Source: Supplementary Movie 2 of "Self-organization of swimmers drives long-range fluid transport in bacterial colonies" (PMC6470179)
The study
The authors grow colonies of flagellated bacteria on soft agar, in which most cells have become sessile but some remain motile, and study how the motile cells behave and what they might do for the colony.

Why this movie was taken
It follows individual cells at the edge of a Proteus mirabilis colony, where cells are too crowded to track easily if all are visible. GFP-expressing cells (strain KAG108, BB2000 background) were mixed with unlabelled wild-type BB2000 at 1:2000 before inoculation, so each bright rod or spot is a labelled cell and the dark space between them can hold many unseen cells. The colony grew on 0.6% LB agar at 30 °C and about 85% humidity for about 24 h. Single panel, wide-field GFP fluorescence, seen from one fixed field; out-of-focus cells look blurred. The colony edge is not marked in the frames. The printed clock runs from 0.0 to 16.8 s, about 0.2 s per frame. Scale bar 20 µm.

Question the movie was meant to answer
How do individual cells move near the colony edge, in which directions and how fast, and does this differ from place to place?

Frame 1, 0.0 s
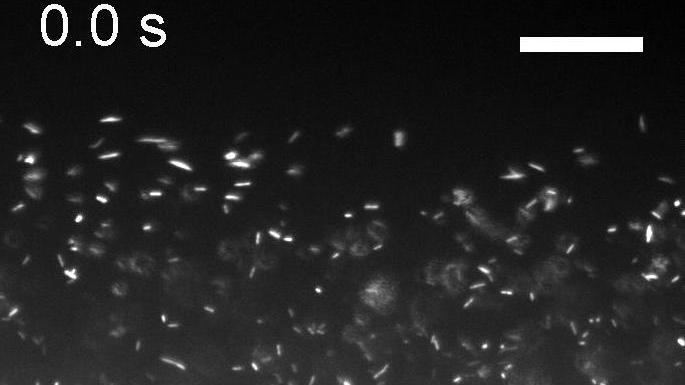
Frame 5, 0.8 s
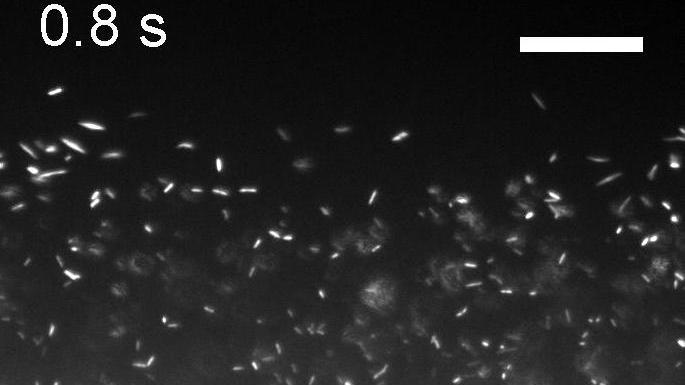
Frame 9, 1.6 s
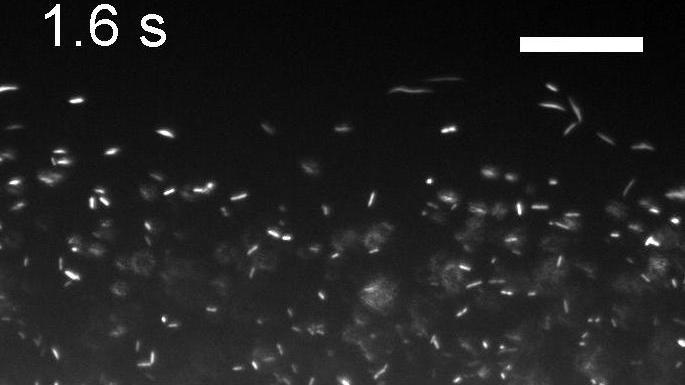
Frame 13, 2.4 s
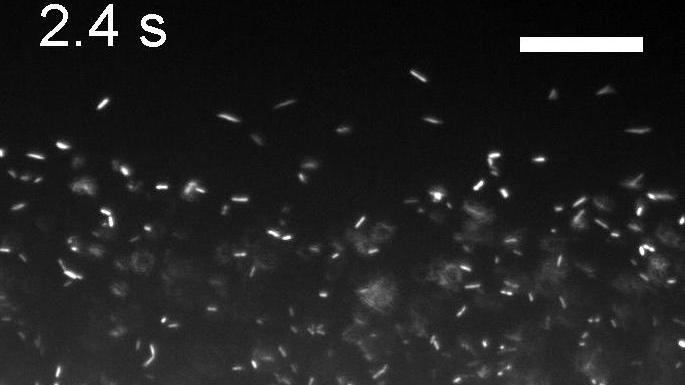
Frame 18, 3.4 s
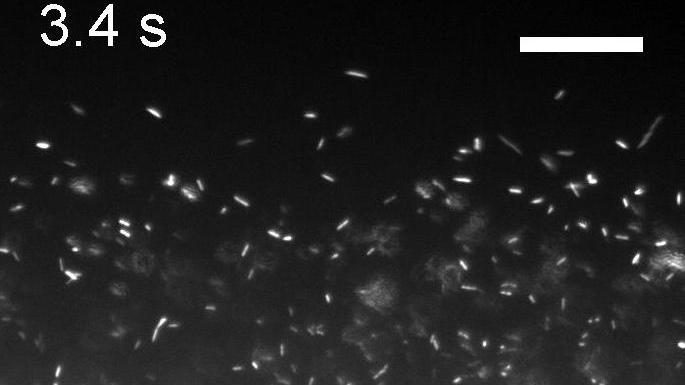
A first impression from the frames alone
There are far too many labelled cells for an unbiased 1:2000 mixture, so this field is probably an enriched or clonal patch. The scale bar makes the field about 111 by 62 µm. Roughly 100 or more sharp labelled rods are visible in a frame, plus hazy ones. At 1:2000 that implies about 200,000 cells under less than 7,000 µm². If each rod covers roughly 2-3 µm², a close-packed layer holds only a few thousand cells, so this would need dozens of layers within the thin slice in focus. I would expect only a few sharp labelled cells. The 1:2000 ratio applied before inoculation and need not hold a day later in one place. Founder effects, spatial sectoring, a growth or motility advantage of the labelled strain, or choice of a bright field could each enrich it. If so, neighbouring rods are often siblings and not independent samples, and the dark space may hold fewer unseen cells than the background suggests. The count is approximate but the mismatch is large.

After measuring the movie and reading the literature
Too many glowing cells for the stated mix
In one filmed field at a bacterial colony edge, about ten times more cells glow, on average, than a 1-in-2000 mixture could supply in a two-cell-thick film, but no test showed the clumping expected of a clonal patch, and the cause is unknown.

The needed test, a phase or total-cell image of this field, does not exist in the paper's files, so what follows bounds the labelled fraction from area and thickness, in one field of one colony.

To follow single bacteria in a crowd, the authors mixed GFP cells into unlabelled ones, nominally 1 in 2000. The first reader noticed that too many cells glow. I confirm this. About 149 labelled objects appear per frame, or 86 by a strict rule for sharp rods; the blank strip is far below threshold, and the scale bar agrees with the optics.

The best test is the outermost 10 µm, where the authors suppose a film 1-2 µm thick. About 9.7 labelled cells per frame cover about 1% of it. For one fully packed layer that is about 20 times nominal; for two, about 10. With two layers, 81 of 85 frames are at least five times above nominal (76 by the strict rule), and 58 (36) are at least ten times. Looser packing (Fig. 2f, a check, for drops) would raise these factors. Inner bands exceed ten times in 84-85 of 85 frames at two layers, but their thickness is unknown.

Some measurements go the other way. The first three frames hold only two labelled cells in the outer 10 µm. The outermost 3 µm reaches fivefold in only 40 of 85 frames at two layers. The excess is therefore uneven, and a thicker inner colony may explain part of it.

A clonal patch of siblings is not supported. Neighbours at 2-4 µm match chance in the static interior (78 against 76.5) and in the moving bands (14 against 15.8; 84 against 85.3; 100 against 119.7). Planted pairs were found in 86-100% of trials when half the cells were paired, but in only 20-64% when a fifth were. Broad enrichment or some sibling pairs remain possible.

The cause is untested. A mixing ratio different from the printed one and a founder-rich, bright field are nearly tied. Clear edge streaming was measured only in the outermost 3 µm, where the excess is weakest, so streaming does not rule out a local patch. A label advantage would have to be large (inference), and wild-type GFP held its ratio in swarms.

The paper's single-cell figures show speeds and directions, not a final ratio. A Serratia study checked its ratio by phase contrast. The lesson is modest: 1:2000 should not be used to estimate unseen cells in this field. The speed and direction results do not depend on it (inference).

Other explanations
1. Local enrichment by founder chance, with a bright field chosen or cropped (about 38%, nearly tied). For: weakest excess in the streaming strip and change of outer counts over time; interior density varies along x, 8.4-15.6 per bin; movie is 685x385 from 2048x2048 frames. Against: no clumping detected. Pairs at 2-4 µm, observed/expected: static interior 78/76.5, outer 14/15.8, mid 84/85.3, rim 100/119.7, a deficit, possibly merged rods. Static 8-16 µm: 885/887. Power for 20% sibling pairs: 0.20 static, 0.20-0.64 moving; for 50%: 0.86 static, 1.0 moving. A broad mixed patch or a minority of sibling pairs is not excluded.
2. Clonal (all-labelled) sector: about 2%. Labelled area is a few percent; fully labelled Movie 7 fills 95-98% of its dense ring (different threshold, qualitative).
3. Growth or motility advantage of KAG108: about 10%. Twenty-fold needs about 4 extra doublings (inference); wild-type GFP held its ratio against DsRed in swarms, but both were labelled, identity with KAG108 was not checked, and the state differs.
4. Much thicker colony in a deep focal volume: about 8%. Could explain part of the interior and rim; the outer film rests on the authors' "presumably" 1-2 µm.
5. Noise or wrong scale: under 2%.

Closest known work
Nearest, PMC6202419 (opened): GFP Serratia mixed at about 1:1000; phase contrast of the same field reported 1000 unlabelled cells per labelled one. Same method; there the ratio was checked and held. What is left here is only that one P. mirabilis field appears not to match its nominal ratio.
PMC4598630 (opened): nominal 1:100 gave about 5 labelled cells per 63x field and 50 per 20x field. Assuming 6.5 µm pixels, about 0.05 per 100 µm2, against 0.9-3.5 here; other species, rough.
PMC9122948 (opened): founder number and position set strain share; same principle as the founder rival, in 1:1 Bacillus biofilms.
PMC6682164 (opened): GFP and DsRed wild-type P. mirabilis kept a constant ratio in swarms.
PMC10958774 and PMC8397776 (search openings only): demixing and demographic noise.

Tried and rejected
Noise: blank region far below threshold. Wrong scale: matches native pixels. Repeated frames: none. Total density from Movie 1 stripes: about 0.39 maxima/µm, down-sampled and not certain single cells, unused. Movie 8 lengths: median 2.4 µm, broad, unreliable; the peer review file gives 5.5 µm for colony-edge cells, longer than the 2.3 µm here, unexplained. Longer unlabelled cells would hold fewer per area and weaken nothing but make the mismatch larger.
Pairs below 2 µm are not interpretable because touching rods merge.
Claim that edge streaming rules out a local patch: withdrawn after a check.
Unresolved: outermost cells go left with the edge on top, Movie 1's go right; a mirrored display is possible, not pursued.

